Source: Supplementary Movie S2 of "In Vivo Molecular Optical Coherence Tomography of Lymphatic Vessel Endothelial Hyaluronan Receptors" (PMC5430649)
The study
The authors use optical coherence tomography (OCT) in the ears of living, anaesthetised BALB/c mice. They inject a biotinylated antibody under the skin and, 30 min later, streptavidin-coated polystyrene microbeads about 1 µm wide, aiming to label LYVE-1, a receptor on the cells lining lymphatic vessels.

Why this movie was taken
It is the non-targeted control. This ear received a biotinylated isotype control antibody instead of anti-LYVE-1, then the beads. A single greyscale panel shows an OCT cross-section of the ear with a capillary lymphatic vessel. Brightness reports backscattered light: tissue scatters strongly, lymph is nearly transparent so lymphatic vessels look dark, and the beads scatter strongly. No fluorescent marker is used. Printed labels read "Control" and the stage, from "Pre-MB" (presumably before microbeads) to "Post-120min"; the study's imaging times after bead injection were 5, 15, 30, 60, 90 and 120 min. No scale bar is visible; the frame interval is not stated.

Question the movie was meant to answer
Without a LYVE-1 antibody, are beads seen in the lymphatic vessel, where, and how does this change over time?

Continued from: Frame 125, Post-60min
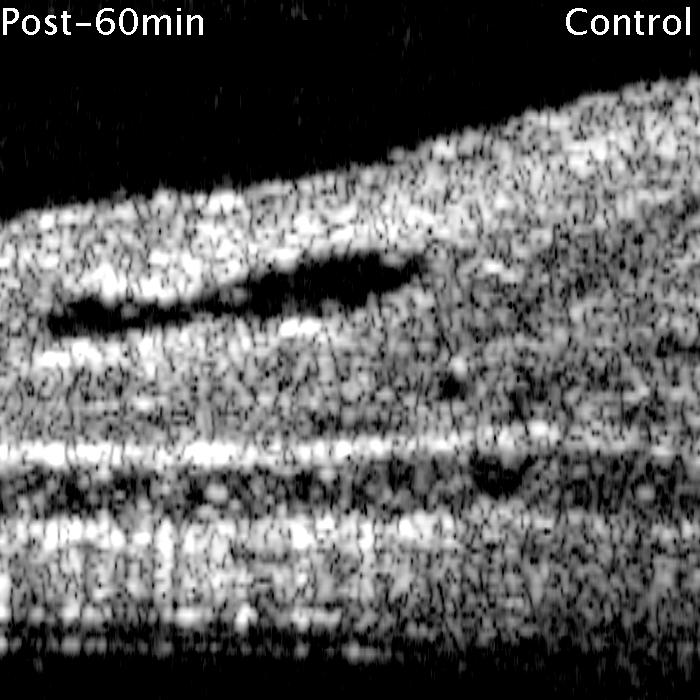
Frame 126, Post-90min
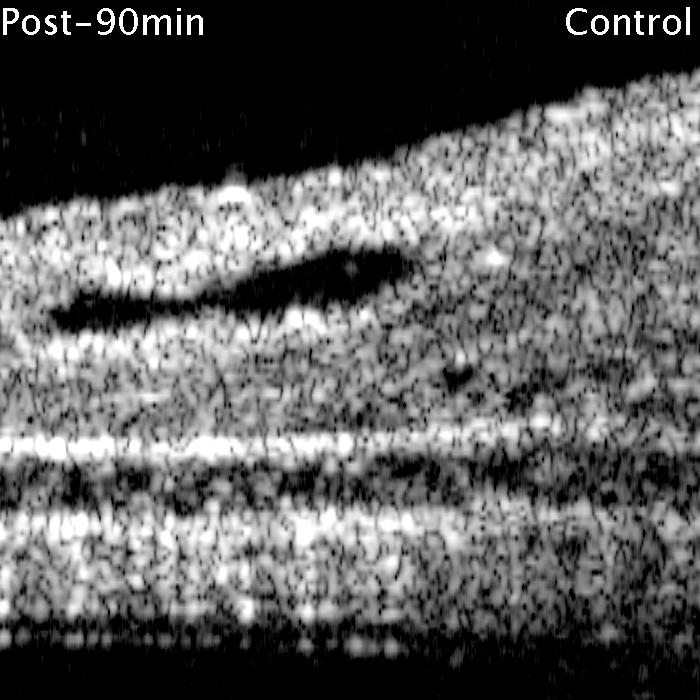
The lymphatic capillary has almost finished clearing by 90 minutes. Transparent lymph runs unbroken from the narrower arm, beneath the skin fold, into the wide stretch, and the scatterer that hung at the neck and the grey under the roof of the tapered end are gone. Without the LYVE-1 tether, the bulk of the beads has not stayed visibly in the lumen, probably through drainage, perhaps helped by settling.

One faint speck now sits beneath the roof of the wide stretch. It could be a cell, a lone bead kept aloft by Brownian motion, a newly arrived bead or something held just outside the section.

The loss of the neck scatterer and the tapered-end grey suggests that neither was firmly fixed, though the altered cartilage pattern shows that the plane has shifted. The bright floor spots persist and remain ambiguous. Lumen depth and ear thickness barely change, suggesting that most of the injected fluid had already drained by 60 minutes.

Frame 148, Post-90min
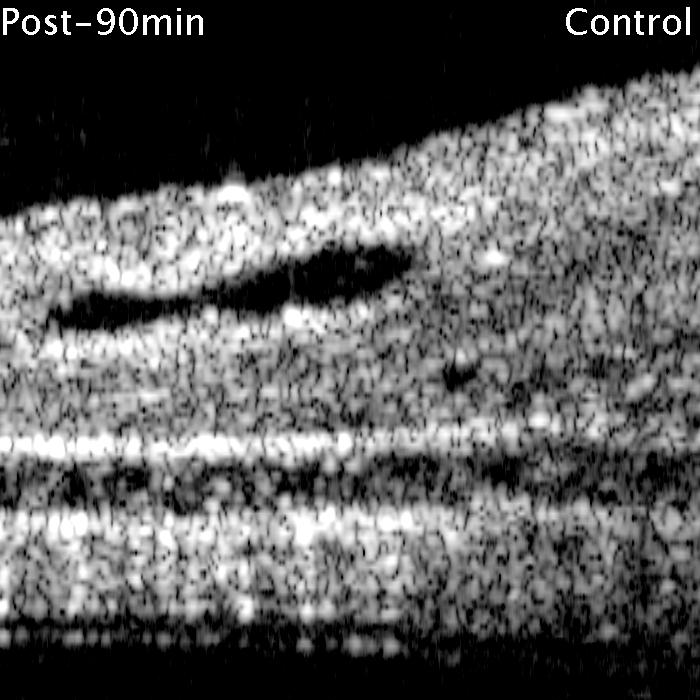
The lymphatic capillary stays almost clear, and no bead suspension returns. The faint speck beneath the roof of the wide stretch shifts a little toward the tapered end and then holds its place. A second faint speck appears slightly deeper partway through, and the two remain together in the lymph. They are therefore two scatterers rather than one shifting, and neither sweeps along the vessel. That suggests nearly still lymph over this short interval, or particles held just outside the section; whether they are beads or cells is unclear.

The neck beneath the skin fold narrows, briefly loses its dark channel to faint grey, then reopens abruptly at a jolt of the ear that is probably a breath. With the floor's bright patch shrinking to a compact spot, a small local plane or tissue shift is likelier than an active constriction. The fine streak across the lumen lines up with that spot, so it is probably an imaging sidelobe from a strong scatterer.

That spot might be a settled bead clump or dermis, but no continuous bead layer lines the endothelium, so widespread nonspecific retention remains unsupported.

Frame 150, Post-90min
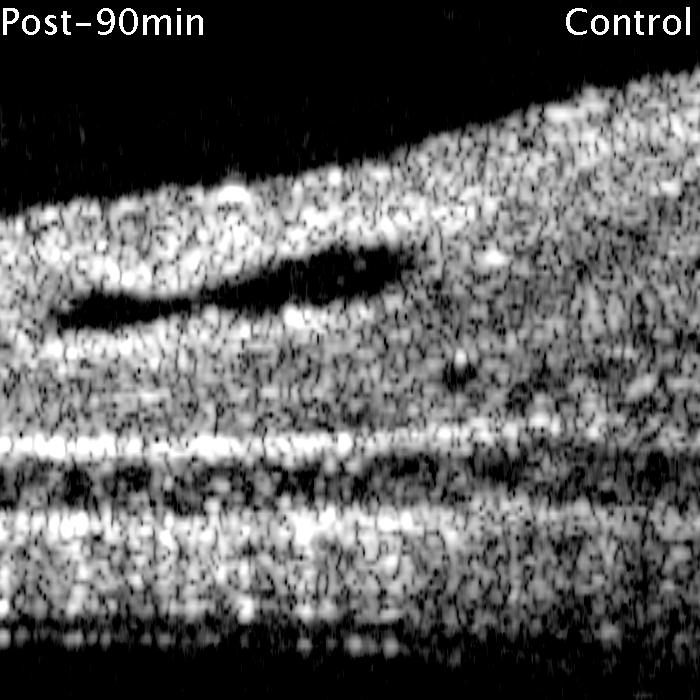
The lymphatic capillary stays clear and its shape barely changes, so by this point in the control the lymph is no longer carrying a visible bead load. The two faint specks in the wide stretch, one a little below the roof and one deeper, stay in the same places with only a flicker in brightness. Such steadiness fits nearly still lymph or contact with the wall outside this plane, and nothing here tells a bead from a cell.

The compact floor spot persists while the streak above it weakens, so the streak was not a structure in the lymph.

Deep to the tapered end, a small dark pocket with a bright point on top of it keeps its form. It could be a tiny fluid-filled vessel or a gap in the tissue. Still no bead layer lines the endothelium.

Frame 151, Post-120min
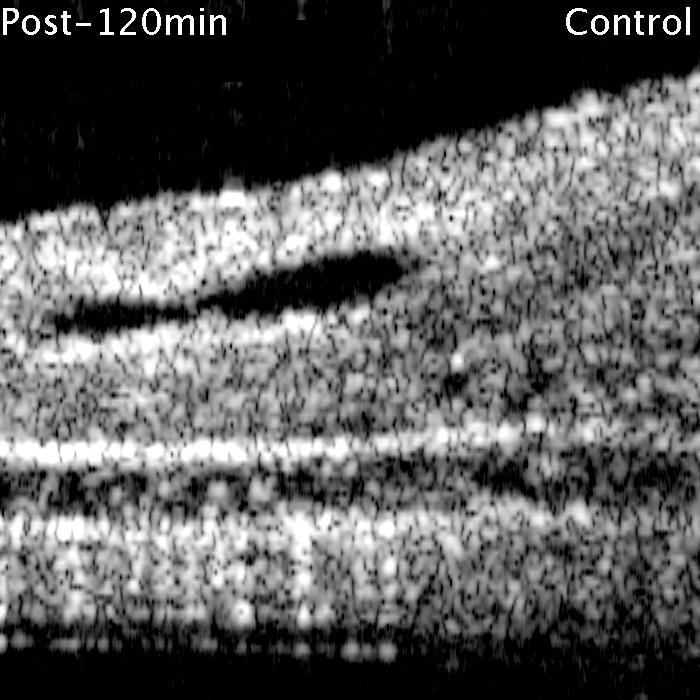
The lymphatic capillary is essentially clear at 120 minutes. Transparent lymph fills the wide stretch and the narrower arm, and the two faint specks seen there at 90 minutes are gone. They were therefore probably transient cells or beads, or ones that have left this section, rather than something lastingly held here. Beads entered without LYVE-1 targeting, but the visible load was not retained, as expected if neither the isotype antibody nor the bead surface binds endothelium strongly.

The compact floor spot has become a short, broader bright patch. The matching change in dermal and cartilage speckle makes a slightly different plane likelier than new settling, though some settled beads could remain hidden there. The narrower arm is a little shallower, which could reflect the same shift or slight further fluid loss.

Deep to the tapered end, the dark pocket and its bright cap persist, supporting a fixed anatomical feature such as a small vessel. No distinct bead layer lines the roof.

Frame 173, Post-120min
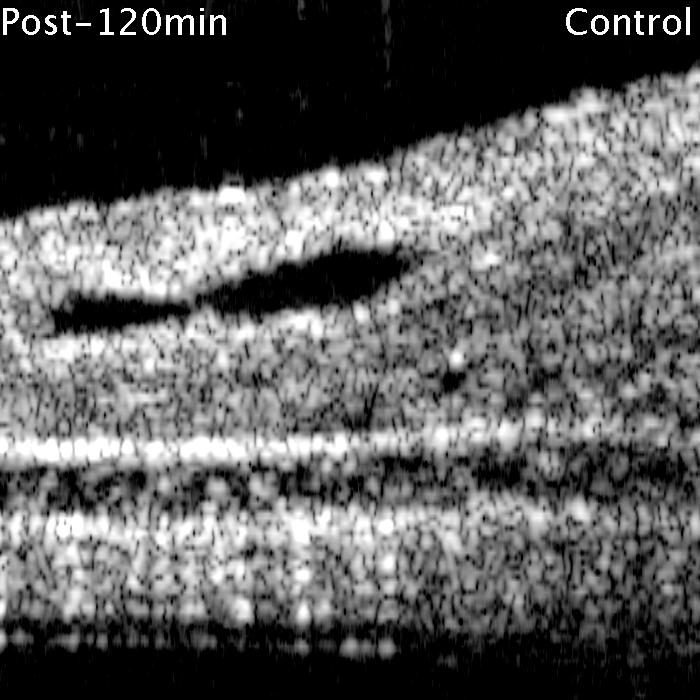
The lymphatic capillary stays free of distinct beads, and its neck flickers between narrowly open and pinched. Beneath the skin fold the dark channel closes to faint grey for a frame or two several times, opens again between, and happens to be pinched at the end; it does not close progressively. The wide stretch keeps its depth and the narrower arm becomes, if anything, more sharply dark. A neck only just cut by the section, with small tissue or plane movements, explains this better than active closure, since capillaries like this lack smooth muscle. A cell or bead clump passing through is possible, but no approaching particle is visible.

The floor's bright patch dims after a jolt of the ear that is probably a breath, then regains most of its strength, and the fine pattern of the deeper dermis also changes. The patch therefore behaves as a fixed scatterer moving in and out of the section, either dermis or settled beads.

With no roof layer or distinct drifting specks, this control shows bead entry without LYVE-1 targeting, then loss of nearly all visible beads by two hours; sparse attachment hidden against bright dermis remains possible.

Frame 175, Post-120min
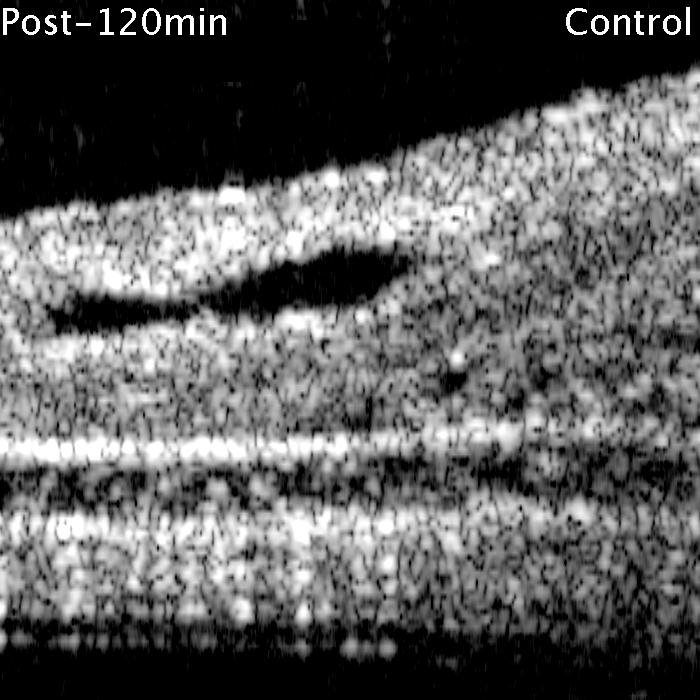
The lymphatic capillary regains its continuity at the neck: the grey bridge beneath the skin fold thins, and a narrow dark channel again joins the two clear stretches. Such quick reversal makes a firmly lodged clump or lasting collapse unlikely. It fits the section drifting back toward the neck's middle, perhaps with breathing or tissue relaxation, though a small passive change in calibre remains possible.

The floor's bright patch strengthens a little further as the neck reopens, as expected of a fixed scatterer, either dermis or settled beads, coming back into the section. The capped dark pocket deeper down stays put while nearby dermal speckle changes, consistent with a fixed structure amid local drift or blood flow.

No bead suspension returns and no distinct layer lines the roof. The control therefore ends with beads having entered without LYVE-1 targeting but showing no clear lasting retention, although sparse wall-bound beads could be missed.

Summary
A lymphatic capillary drains the mouse ear dermis through a thin endothelial wall. Lymph scatters little light and beads scatter strongly, so lumen brightness reports bead load. Before beads, the lumen was open, clear apart from one passing faint speck, and narrowed beneath a skin fold. By 5 minutes it was distended and full of shifting grey speckle while the ear thickened, as expected if injection pressure drove bead suspension inside through opened junctions or needle-torn vessels. At 15 minutes clearer lymph appeared unevenly beside and beneath the fold; it spread along the roof toward the wide stretch while grey crept back behind it, suggesting irregular fluid movement. By 30 minutes most of the lumen was clear, with several specks that hardly moved. At 60 and 90 minutes one or a few isolated scatterers remained, and at 120 minutes the lymph was essentially clear. Drainage probably removed most beads; settling may have helped, but Brownian motion limits it for 1 µm beads. No active contraction was evident; the neck's flickering between narrowly open and pinched fits small movements of the section, some at brief whole-ear jolts that are probably breaths.

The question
Partly answered. Without LYVE-1 antibody, grey signal that is most likely beads fills nearly the whole lumen at 5 minutes, clears unevenly at 15, and is mostly gone by 30; the 90- and 120-minute frames show an almost clear vessel. No distinct layer forms along the exposed roof, so lasting nonspecific retention is not evident. In the study's companion anti-LYVE-1 ear, beads also fill the lumen at 5 minutes, but by 15 minutes many separate specks hold fixed positions and some remain at 60 to 90 minutes. In the control the wide stretch still holds shifting suspension at 15 minutes, and fewer specks remain later. That contrast is what LYVE-1 binding would produce, although the specks thin out in both ears and each is one ear and one section. Sparse wall-bound beads could hide against bright dermis, floor spots remain ambiguous, and the plane shifts between stages.

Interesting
1. The capillary clears unevenly at 15 minutes, with clear lymph along the roof and grey suspension below, and its spread quickens near two probable breaths. Pulses of lymph, with the denser suspension slumping, could explain this, as could a nudged section. Confidence is low to moderate; timed volumes with recorded breathing and neutrally buoyant beads would separate these.

2. After clearing, the capillary's floor lies about a third farther from the cartilage than before beads, and the ear seems slightly thicker, while the lumen is shallower. Fluid may remain in the dermis beneath the vessel after luminal pressure falls. Confidence is low because the plane differs; registered volumes and saline-only injection would test it.

3. Deep to the tapered end, a small dark pocket under a bright cap is clear from 60 to 120 minutes, with a fainter version at 30 and a possible counterpart at 5. It could be another lymphatic or a tissue gap, the cap perhaps a bead clump or ordinary tissue. I am fairly sure it persists, but unsure of its identity. Volume tracing, OCT angiography, and LYVE-1 histology with fluorescent beads would identify both.

